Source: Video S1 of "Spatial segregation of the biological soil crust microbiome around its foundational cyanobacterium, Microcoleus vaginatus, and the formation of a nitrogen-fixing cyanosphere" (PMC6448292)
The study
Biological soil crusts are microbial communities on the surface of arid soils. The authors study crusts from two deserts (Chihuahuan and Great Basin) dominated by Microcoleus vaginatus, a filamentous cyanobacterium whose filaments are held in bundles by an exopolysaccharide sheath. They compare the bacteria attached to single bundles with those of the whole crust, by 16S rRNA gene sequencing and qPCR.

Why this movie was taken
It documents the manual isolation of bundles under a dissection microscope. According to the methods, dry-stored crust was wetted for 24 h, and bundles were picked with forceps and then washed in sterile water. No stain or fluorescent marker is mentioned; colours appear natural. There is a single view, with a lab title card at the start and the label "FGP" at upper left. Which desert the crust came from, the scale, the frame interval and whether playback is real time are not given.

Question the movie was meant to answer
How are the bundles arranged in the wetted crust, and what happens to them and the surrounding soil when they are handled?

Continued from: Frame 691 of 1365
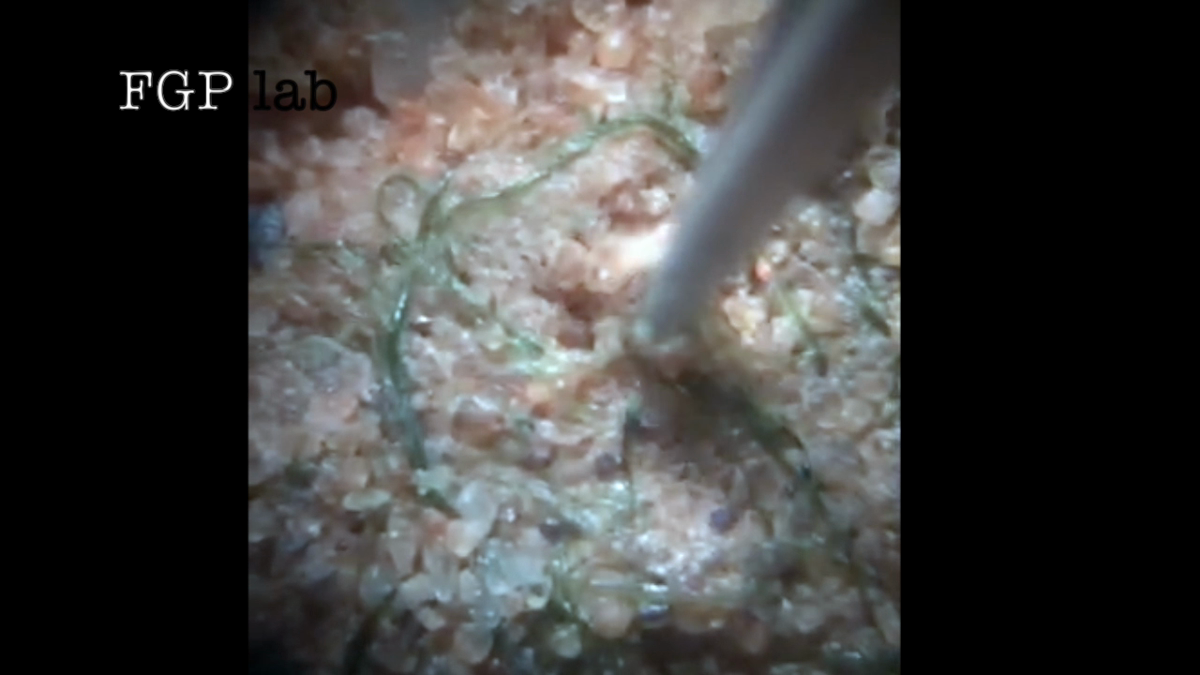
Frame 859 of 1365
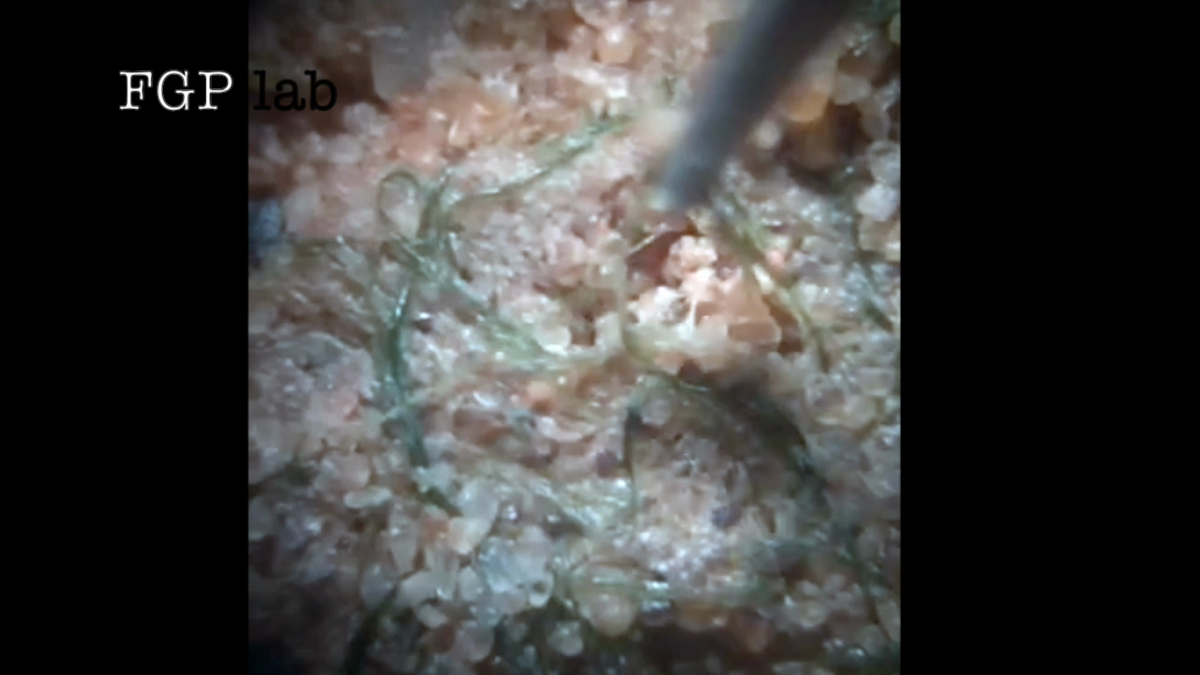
The Microcoleus bundles are now bearing load as cords, and one of them has given way. A pigmented bundle straightens between the forceps and the cord in the soil, drawing that cord into a taut kink. A paler strand stretches from near the tip to an anchorage beside a clear grain, and a third strand runs to the far side of the pit. Around frame 820 the first bundle's connection to the cord lets go abruptly and the kink flattens out. The shared sheath probably passed tension along many filaments until the join tore, or until two adhering bundles peeled apart; the break itself is not resolved. The cord's quick return shows that it had been under tension.

The pale strand swings as the forceps move, yet its far end stays close to the grain, so burial or adhesion probably holds it. It could be sheath with few filaments, or a fungal hypha; its look alone can't decide.

After the release, the third strand carries the pull and shifts grains in the pit, leaving a bright grain lying against it. Force is therefore reaching the soil through the strand, by sheath adhesion, entanglement or water films. The enlarged pit also shows short, bright threads between clustered grains, so cohesion extends below the surface. The thick cord beyond the pit stays put, so load remains local, although the arching cord's near end is now hidden or displaced beside the tip.

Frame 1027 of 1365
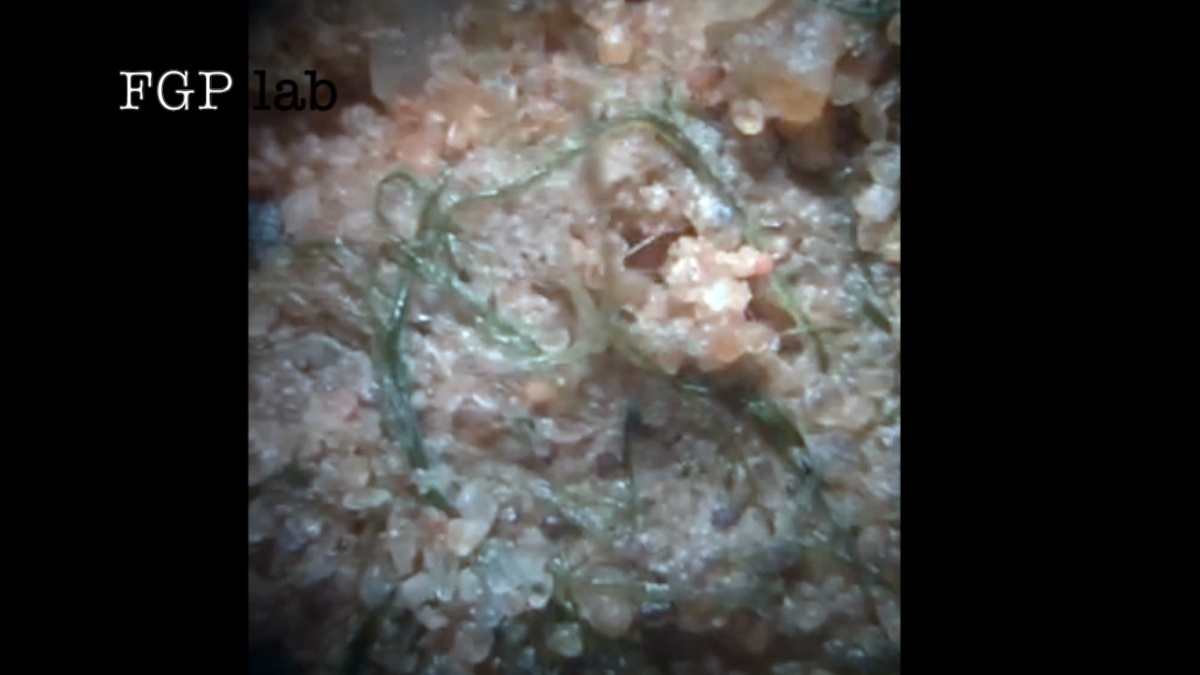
The bundle is shedding its holds on the soil one after another while its lower end still resists. Early on, the lifted strand parts from the far side of the pit, leaving a pigmented strand in place there, and pulls instead on the grain clump. The clump shifts and turns, exposing bright grains. The lifted strand then lets go of the clump and, as the forceps withdraw from view, swings across the pit. It ends almost upright above a pale, forked anchorage near the clear grain, where one loose arm has swung up to join it. Its blur fits a strand raised above the focal plane. It stays continuous through these transfers, so the sheath is probably still carrying tension along its filaments even as its attachments fail.

After turning, most of the clump stays in the pit as the strand moves away. Most soil is therefore being left behind: the bundle's grip could dislodge the clump but not lift it. Fine particles could still be adhering unseen.

The arching cord reappears continuous over its bend, so its near end was hidden by the forceps rather than pulled away; load remains local.

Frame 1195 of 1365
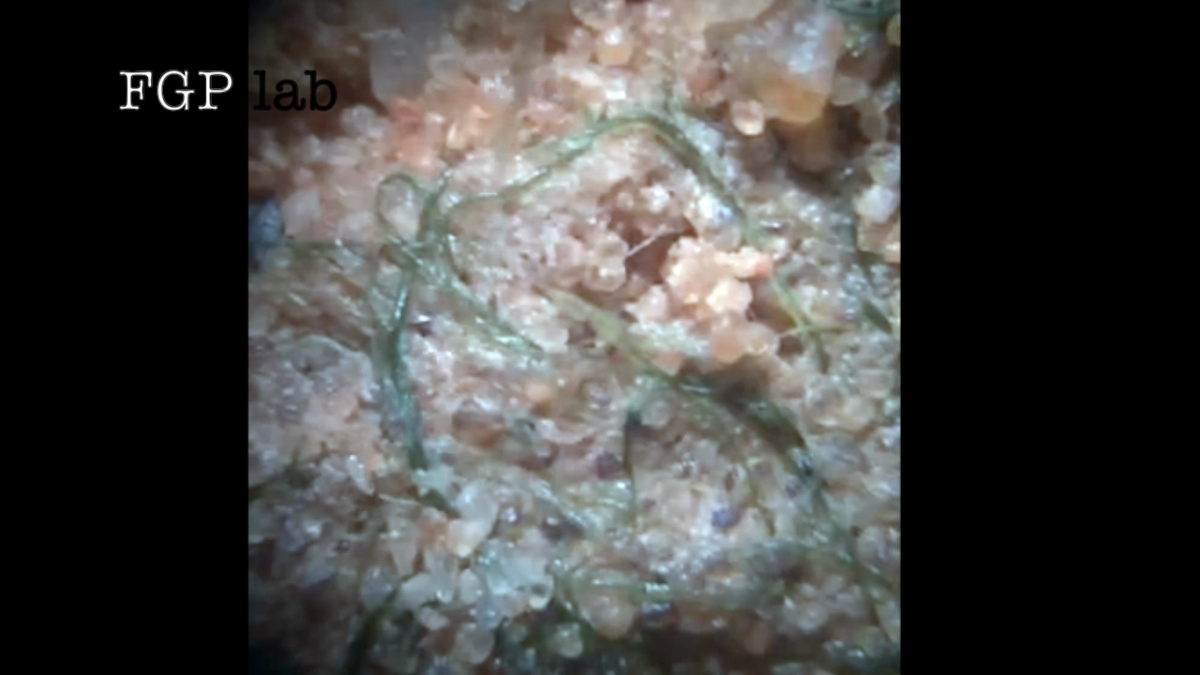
The lifted strand has now come free, probably by parting rather than by pulling its whole length from the soil. It stays nearly upright through most of the interval, and the cord along the pit's lower edge now rises into it, so this cord is being drawn off its grains and shares the load with the pale arm beside the clear grain. The pale arm then disappears, and soon afterward the strand swings away, leaving a pigmented, tapered end that runs back into the cord below the pit. Losing one anchorage probably shifted load onto the other until the hydrated sheath tore or filaments slid past one another; two adhering bundles peeling apart would look similar. The last step is abrupt compared with the long hold before it. The freed strand still hangs as a blur above the arching cord.

The remaining end stays slightly raised without an obvious recoil, as a soft, wet gel might. The pit, grain clump, neighbouring upright strand and arching cord hold their places, so the release did not drag the network or visible grains along. The picked sample is therefore probably part of a bundle, with growth left behind in the crust.

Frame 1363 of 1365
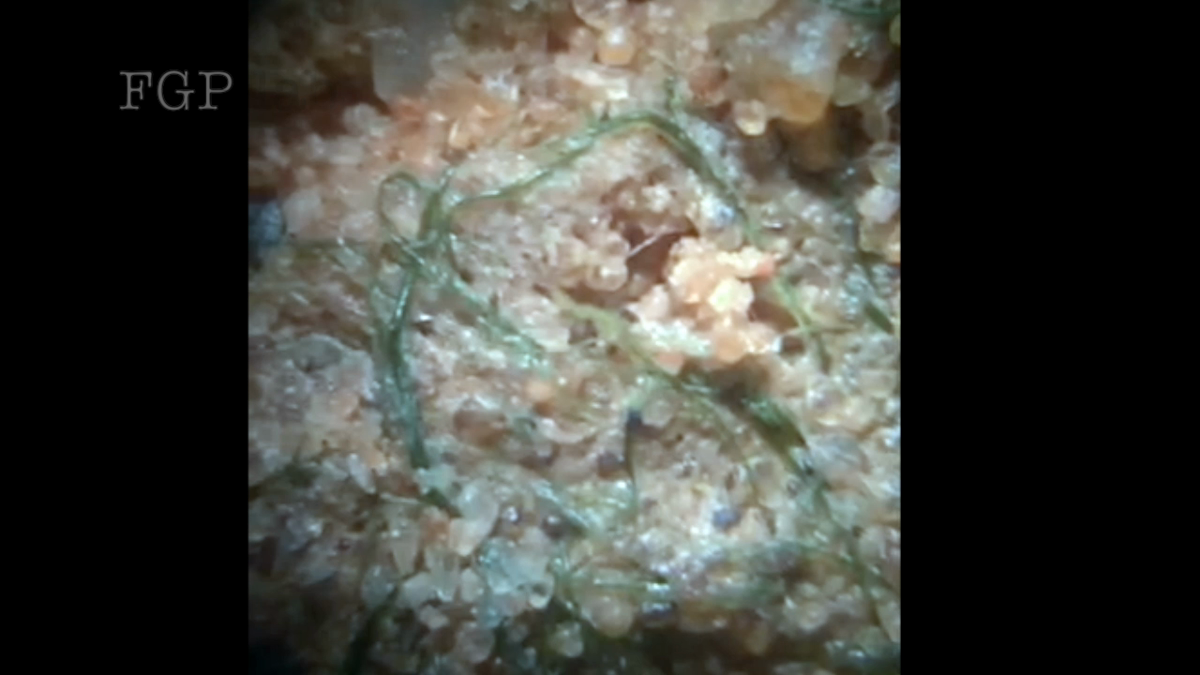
The crust has come to rest, with the remaining bundle and its surroundings holding their shape once the load is gone. The freed strand fades from above the arching cord at the start, so the picked length has left the view or the focal plane. The leftover end sharpens slightly together with the soil beside it, which points to focus or exposure rather than movement. It neither springs back nor creeps visibly, as expected if the soft, wet sheath had little elastic tension left or clung to the grains.

The pit stays open, with a pale thread still across it and the dislodged clump beside it. Sheath, fine threads and water films could all be holding its walls, and this view can't separate them. The arching cord, loop and thick cord beyond the pit are unmoved, so the damage stayed local. Overall, bundles form a loose, partly buried network from which one length can be drawn with little visible soil, once its attachments have failed one by one. No gliding is discernible, which says nothing about whether the filaments are active.

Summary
In this wetted crust, pigmented Microcoleus bundles form a loose, partly buried network of flexible cords that span many mineral grains. The shared exopolysaccharide sheath, itself not resolved, probably lets many filaments carry load together. Only title cards and a black screen precede frame 523. There, cords are visible curving, splitting and disappearing among grains, with forceps already nearby. Around frame 600, the tip displaces grains and widens a hollow crossed by a fine thread; by frame 691, the handled bundle's upper end yields while its neighbours stay put. Between frames 750 and 820, pigmented and paler strands bear tension; then one pigmented strand lets go abruptly and the cord it had kinked flattens out. By frame 1027, the lifted strand has shed its holds on the far side of the pit and on a grain clump, which turns but is left behind. Near frame 1130 the pale anchorage disappears, and by frame 1159 the strand is free, leaving a tapered end. Through frame 1363, that end neither recoils nor creeps visibly, and pit and network hold their shape. Neither gliding nor physiological activity is discernible.

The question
The movie answers partly. Frame 523 shows the arrangement most clearly: curved, branching or crossing cords, partly buried, although forceps are already present and true junctions can't be told from overlaps. Frames 691 to 1195 show that the handled material lifts as flexible cords held at several points, which fail one after another, the pigmented strand first and the last hold by frame 1159, probably leaving part of the bundle behind. Frames 595 to 931 show the soil response: grains are displaced locally, a small hollow becomes an open pit and a clump is turned by the strand, while the arching cord and other neighbours keep their places. Little soil visibly leaves with the strand, but blur hides fine particles. The freed sample is never shown in focus, and washing is not shown, so its cleanliness can't be judged.

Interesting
First, a fine pale thread spans the hollow. It is faint in the opening view, clear by frame 604 and still in place at the end, so it predates the pull and survives the loss of grains around it. It could be emptied sheath or a fungal hypha, which would add a second soil binder. Its presence is clear; its identity is not. Chlorophyll autofluorescence combined with chitin and polysaccharide stains could separate these.

Second, the grain clump turns under the strand's pull, yet most of it stays together after the strand lets go. Diffuse exopolysaccharide, fine threads or water films could bind it. I am fairly confident of the cohesion, not its cause. Submerging clumps to remove capillarity, then applying polysaccharide-degrading enzymes, would test this.

Third, strands separate abruptly at least twice, with different aftermaths: near frame 820 the loaded cord relaxes at once, whereas the end left by frame 1159 shows no obvious recoil. The hydrated sheath may dissipate tension by filament sliding, but tearing, or peeling of adhering bundles, is equally possible. My confidence in the mechanism is low. Pulling single bundles on a force sensor at different hydration levels, then imaging the broken ends, would distinguish these and show whether picking samples sheath and filaments evenly.

